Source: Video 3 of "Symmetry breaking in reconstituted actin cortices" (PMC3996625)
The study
The authors build a cell-free system. Diluted Xenopus laevis egg cytoplasmic extract with labelled actin is enclosed in water-in-oil emulsion droplets. An amphiphilic, Bodipy-conjugated version of the bacterial protein ActA, which activates Arp2/3 to nucleate branched actin, is added so that it goes to the inner water-oil interface. They study the actin network there and what controls its organisation.

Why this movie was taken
It is a photobleaching (FRAP) experiment on one droplet incubated at 20°C. A small region of the actin layer at the interface was bleached with a high-intensity laser pulse. Magenta is rhodamine-labelled actin, both monomers and filaments; ActA is not shown. Single-plane scanning confocal images. Lower panel: the whole droplet, field of view 132 µm wide, with a scale bar whose length is not stated. Upper panel: zoom on the area near the bleached region. The printed clock gives time relative to bleaching, from -60 s to 150 s, over 9 frames.

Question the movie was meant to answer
What happens to the actin signal in the bleached region, and in the rest of the droplet, over the minutes after bleaching?

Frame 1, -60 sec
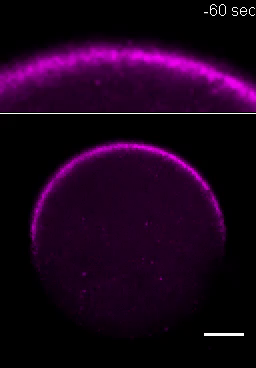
The droplet is a stripped-down cell cortex: Xenopus egg cytoplasm, roughly 100 µm across, supplies actin, Arp2/3 and the factors that disassemble filaments, while ActA at the inner oil interface activates Arp2/3. From other work on ActA and extracts, Arp2/3 should nucleate branches near the interface, filaments should grow from ATP-actin monomers, and ADF/cofilin and its partners should sever and depolymerise older filaments, returning subunits to the pool.

Before bleaching, the actin network has already broken symmetry. Rhodamine-actin is concentrated in a continuous, slightly uneven cortical layer over about half of the interface, which fades out near the equator, leaving the opposite side almost bare. The interior holds a dim, diffuse signal, probably mostly monomers and short filaments, with a few small puncta that may be actin aggregates. ActA is not shown, so this frame cannot say whether it is polarised too.

A single image cannot tell a static, crosslinked shell from one that is constantly rebuilt, since both would look like this cap. Bleaching a patch tests that: a lasting dark gap would mean stable filaments, refilling from the interface inward would point to new assembly there, and refilling from the sides would suggest lateral movement.

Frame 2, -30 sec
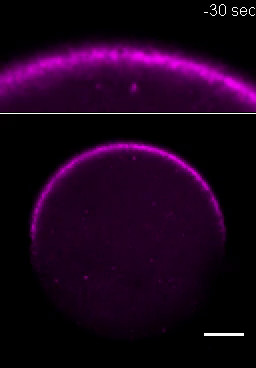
The actin cap stays polarised over these 30 seconds but is not perfectly steady. The rhodamine-actin layer still covers about half the interface with the same thickness, and the far side stays bare, yet the layer is about 4% dimmer, and about 10% dimmer near one of its fading margins. The cytoplasm is about 2% brighter. The change is small, but a dimmer cap beside a slightly brighter interior hints that disassembly runs a little ahead of assembly and returns subunits to the soluble pool; imaging itself may also bleach the cap slightly, and one interval cannot separate them.

Such a small net change says nothing about how fast filaments turn over. A nearly constant amount of actin fits long-lived filaments, or rapid Arp2/3-driven assembly almost matched by disassembly. It does mean that a loss of tens of per cent in the bleached patch can be credited to the laser pulse.

The interior puncta are in a new arrangement, including one now just beneath the cap, so these small actin-containing particles are mobile and probably drift through the fluid extract and in and out of the confocal plane. They are too sparse and irregular to show a directed flow toward or away from the cap.

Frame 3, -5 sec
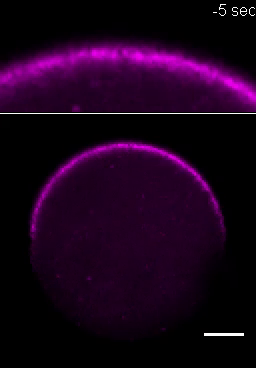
The cap keeps its polarity in this last frame before the bleach but goes on losing actin signal slowly. The layer is about 4% dimmer than 25 seconds ago, and one fading margin loses most, about 16%, so that the visible edge there retreats toward the middle of the cap by roughly 2 µm. Assembly therefore probably falls slightly short of disassembly, most clearly where the network is thinnest, although some dimming by imaging is possible.

The fine texture of the cap persists. A narrow actin-poor notch near its middle and the denser patches on either side stay within about a micrometre of their earlier places, so the layer shows no appreciable sliding along the interface here, which makes rapid sideways refilling of the bleached patch less likely. A fixed texture does not prove that the filaments are static: subunits could pass through the network while slow-moving nucleation sites or a persistent meshwork keep rebuilding it in the same places.

The bright punctum just beneath the cap is no longer there, and the other interior puncta have rearranged, as expected for small particles in fluid extract. The intervals are too long to trace individual paths.

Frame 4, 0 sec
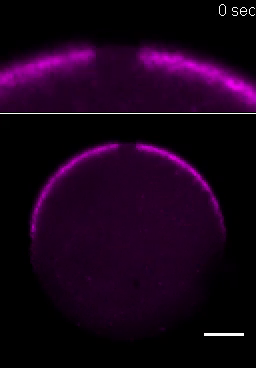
The laser has erased the rhodamine label from about 9 µm of the cap without deforming the droplet's edge. The filaments there are probably still in place but dark, although some photodamage cannot be excluded. The bleach is not a perfect cut: beside one end the cap is partly dimmed for another 3 µm or so. Farther away the cap changes by less than 2%, so the loss is local.

The bleached stretch is not black: it carries a faint, even signal, close to that of the cytoplasm, right up to the interface. Soluble actin probably accounts for it, because unbleached monomers and short filaments can diffuse across a few micrometres within seconds. The dim inner fringe of the cap, 3-5 µm beneath the interface, has lost about half its signal too, so it is largely held in place with the network, or is blurred light from it. Deeper cytoplasm shows almost no shadow, as expected if the soluble pool mixes quickly.

The contrast between patch and neighbours shows that actin in the layer is held far more firmly than the soluble pool. The bleach also erased the notch used as a landmark, leaving the two ends as markers of sideways movement.

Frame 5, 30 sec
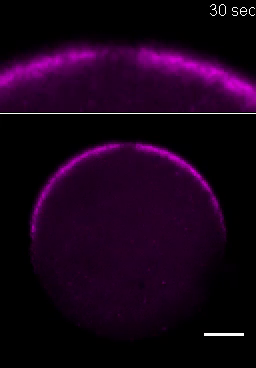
Fluorescent actin is being built back into the bleached cortex, so the cap is at least partly a turning-over network. After 30 seconds a faint rhodamine-actin layer spans the whole gap, brighter than the cytoplasm just beneath and amounting to about a quarter of a full recovery to its neighbours' level. The soluble pool had already refilled the patch at 0 sec, so this extra signal probably marks labelled subunits joining filaments.

The new signal hugs the oil interface, as expected if ActA-activated Arp2/3 nucleates filaments there, though it is too dim to judge its thickness reliably. The two ends of the gap stay within about 0.2 µm of their places, so sliding of the old network contributes little. The margins gain slightly more than the middle, which leaves room for a small sideways contribution.

The rest of the cap dims by only about 2%. If the patch is typical, assembly therefore replaces actin much faster than the cap as a whole loses it, which requires disassembly nearly as fast as assembly; recovery alone does not show that.

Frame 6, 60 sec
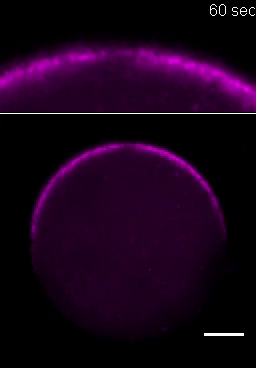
The bleached cortex keeps gaining labelled filaments, which now form a distinct thin line along the oil interface. Recovery has reached roughly 40% of the neighbours' level, and the rhodamine-actin layer crosses the whole gap. It is dimmer than the flanking cap and about half a micrometre shallower. Its position at the outer edge fits new branches nucleated at the interface by ActA and Arp2/3. If older, bleached filaments are being pushed inward as new ones form, they would lie just beneath this line, but they are dark and cannot be seen.

The middle of the gap fills along with its margins. The ends of the gap stay in place and lose contrast without spreading, and the texture of the flanks keeps its position, so lateral sliding is at most a minor source.

The unbleached cap is about 5% dimmer than 30 seconds ago while the cytoplasm is about 3% brighter. New filaments are therefore forming in a cap that is not growing. Disassembly probably matches or slightly exceeds assembly and returns actin to the soluble pool; bleaching by the imaging alone would not brighten the interior.

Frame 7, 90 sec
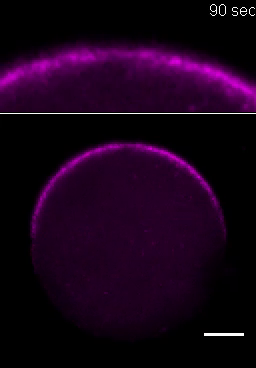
The bleached cortex has now passed roughly the halfway point of its recovery, so about half of the actin here is exchanged in little more than a minute. The rhodamine-actin line that was thin and dim at 60 seconds has brightened into a continuous band joining the flanking caps, with a peak about 70% as bright as theirs and the dimmest part still near the middle of the gap.

The new band starts at the oil interface and brightens in place: its inner boundary is no deeper than at 60 seconds and remains about 0.4 µm shallower than the neighbouring cap. That fits ActA-activated Arp2/3 nucleating filaments near the interface while the inner part of the network, made of older filaments, is replaced later. The difference is close to the spread among stretches of unbleached cap, so inward flow is not shown.

Bright patches beside both ends hold their places, so the flanks have not slid together to close the gap. The cap elsewhere dims by another 4% or so, with its margins fading most. This rapid assembly is therefore offset by slightly faster loss, plausibly through ADF/cofilin and its partners, perhaps with some bleaching by the imaging.

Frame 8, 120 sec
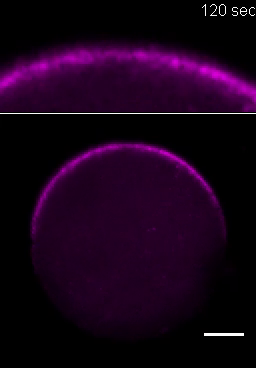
The bleached cortex continues to exchange its dark filaments for labelled ones, but the exchange is not finished. The rhodamine-actin layer runs continuously through the former gap at about 80% of its neighbours' peak brightness, which is roughly 60-75% of a full recovery, and the middle is still the dimmest stretch of the central cap. The gain is smaller than in the first 30 seconds, as expected when a turning-over network nears its steady state: newly added labelled subunits increasingly replace subunits that are already labelled. At least most of the actin here is therefore not permanently locked in place, with half-recovery at roughly 70-90 seconds.

The refilled layer is still slightly shallower than its neighbours and has not overshot them. A dense patch beside the former gap stays put while the middle fills, further evidence against sideways sliding.

The cap remains polarised but is shrinking. It dims by about 5% in this interval while the cytoplasm brightens, and one margin retreats by about 3 µm. Filament loss therefore appears to outpace assembly, most clearly at the edge. In crude extracts coronin, cofilin and Aip1 together rapidly disassemble Listeria actin tails (PMC10638096), so they are plausible agents here.

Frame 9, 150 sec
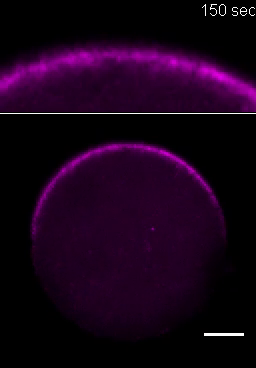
The bleached cortex is still recovering as the record ends. It gains a little more rhodamine-actin, reaching about 70-80% of a full recovery relative to its neighbours, but its middle remains the dimmest stretch of the central cap. The layer is still about half a micrometre shallower, and its inner fringe is the part that lags. This fits older dark filaments persisting on the inner side while new ones form near the interface, but a small stable fraction would look similar at this time.

The cap itself is losing actin. Since -60 sec it has dimmed by about a quarter and its two visible edges have retreated by several micrometres, while the cytoplasm has brightened by about 12% and the total signal in the plane has stayed constant within about 2%. That pattern is what net disassembly, returning actin to the soluble pool, would give; bleaching by imaging alone would not brighten the interior, though a slow focus drift cannot be excluded. The dark filaments are not seen to leave, but because the neighbouring cap keeps less actin while presumably assembling it at a similar rate, loss there must exceed assembly.

The dense patch beside the former gap persists, and the far side stays bare. The cap's polarity thus outlasts most of its filaments. What maintains it is not shown here, but in another droplet of this study ActA is spread almost evenly around the interface while actin forms a cap, so localised ActA is not required for one.

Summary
Xenopus extract supplies actin, Arp2/3 and disassembly factors, and ActA at the inner oil interface should activate Arp2/3 to nucleate branched filaments there. From -60 to -5 s the actin network formed a polarised cap over about half the interface, with the far side nearly bare, but it was already dimming slowly. At 0 s the laser erased the label from about 9 µm of the cap; the faint signal left there probably came from fast-diffusing soluble actin. Labelled actin spanned the gap faintly by 30 s, formed a thin line at the interface by 60 s and a brighter band by 90 s. At 150 s the patch had made about 70-80% of a full recovery relative to its neighbours and was still slightly dimmer and shallower. The network is therefore built continuously. Meanwhile the whole cap lost about a quarter of its signal and the cytoplasm gained about 12%, so disassembly probably ran somewhat ahead of assembly. Polarity persisted throughout.

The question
The bleached region regains its actin signal across its whole width, with half-recovery at roughly 70-90 s, and is not quite level with its neighbours at 150 s. The rest of the cap dims gradually and its visible edges retreat by several micrometres, the interior brightens slightly, and the far side stays bare. The movie answers this clearly: compare -5, 0, 30, 90 and 150 s. Most cortical actin exchanges within about two and a half minutes, with little contribution from sideways sliding, since the ends of the gap and the cap's texture stay in place. It answers the mechanism only partly: ActA-driven assembly at the interface fits the thin line at 60 s, but disassembly and inward flow are inferred. The times come from one droplet and from exported images, so they are estimates.

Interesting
1. The cap's polarity outlasts most of its filaments. In Video 4, a different droplet of this study, ActA is spread almost evenly around the interface while actin varies about tenfold, so an actin cap does not need an ActA cap. In Video 2 a cap forms as cortical actin flows along the interface, so contraction of the network, or local differences in Arp2/3 activity, could set up the polarity. I am confident of the persistence, not the cause. Imaging ActA, Arp2/3 and actin together while inhibiting myosin or depolymerising actin would test it.

2. The new layer starts at the interface, and the inner fringe of the cap recovers last. This could reflect inward displacement of filaments, as occurs in ageing Arp2/3 networks in cells (PMC10638096). My confidence is low: the inner boundary did not visibly move inward during recovery, and the difference in depth is about half a micrometre. Photoactivating actin in a thin strip, or measuring radial profiles every few seconds, would test it.

3. The cap dims while the cytoplasm brightens, and the total signal in the plane stays constant within about 2%. Net disassembly into the soluble pool explains this best; photobleaching alone does not, because the interior should dim too. The loss, about 7% of the cap signal per minute, is several times slower than turnover. In Video 1, a droplet at 30°C, the cortex dimmed by only about 4% over the same times. I am fairly confident of the redistribution, but a slow focus drift remains possible. Imaging in three dimensions at different intervals would settle it.

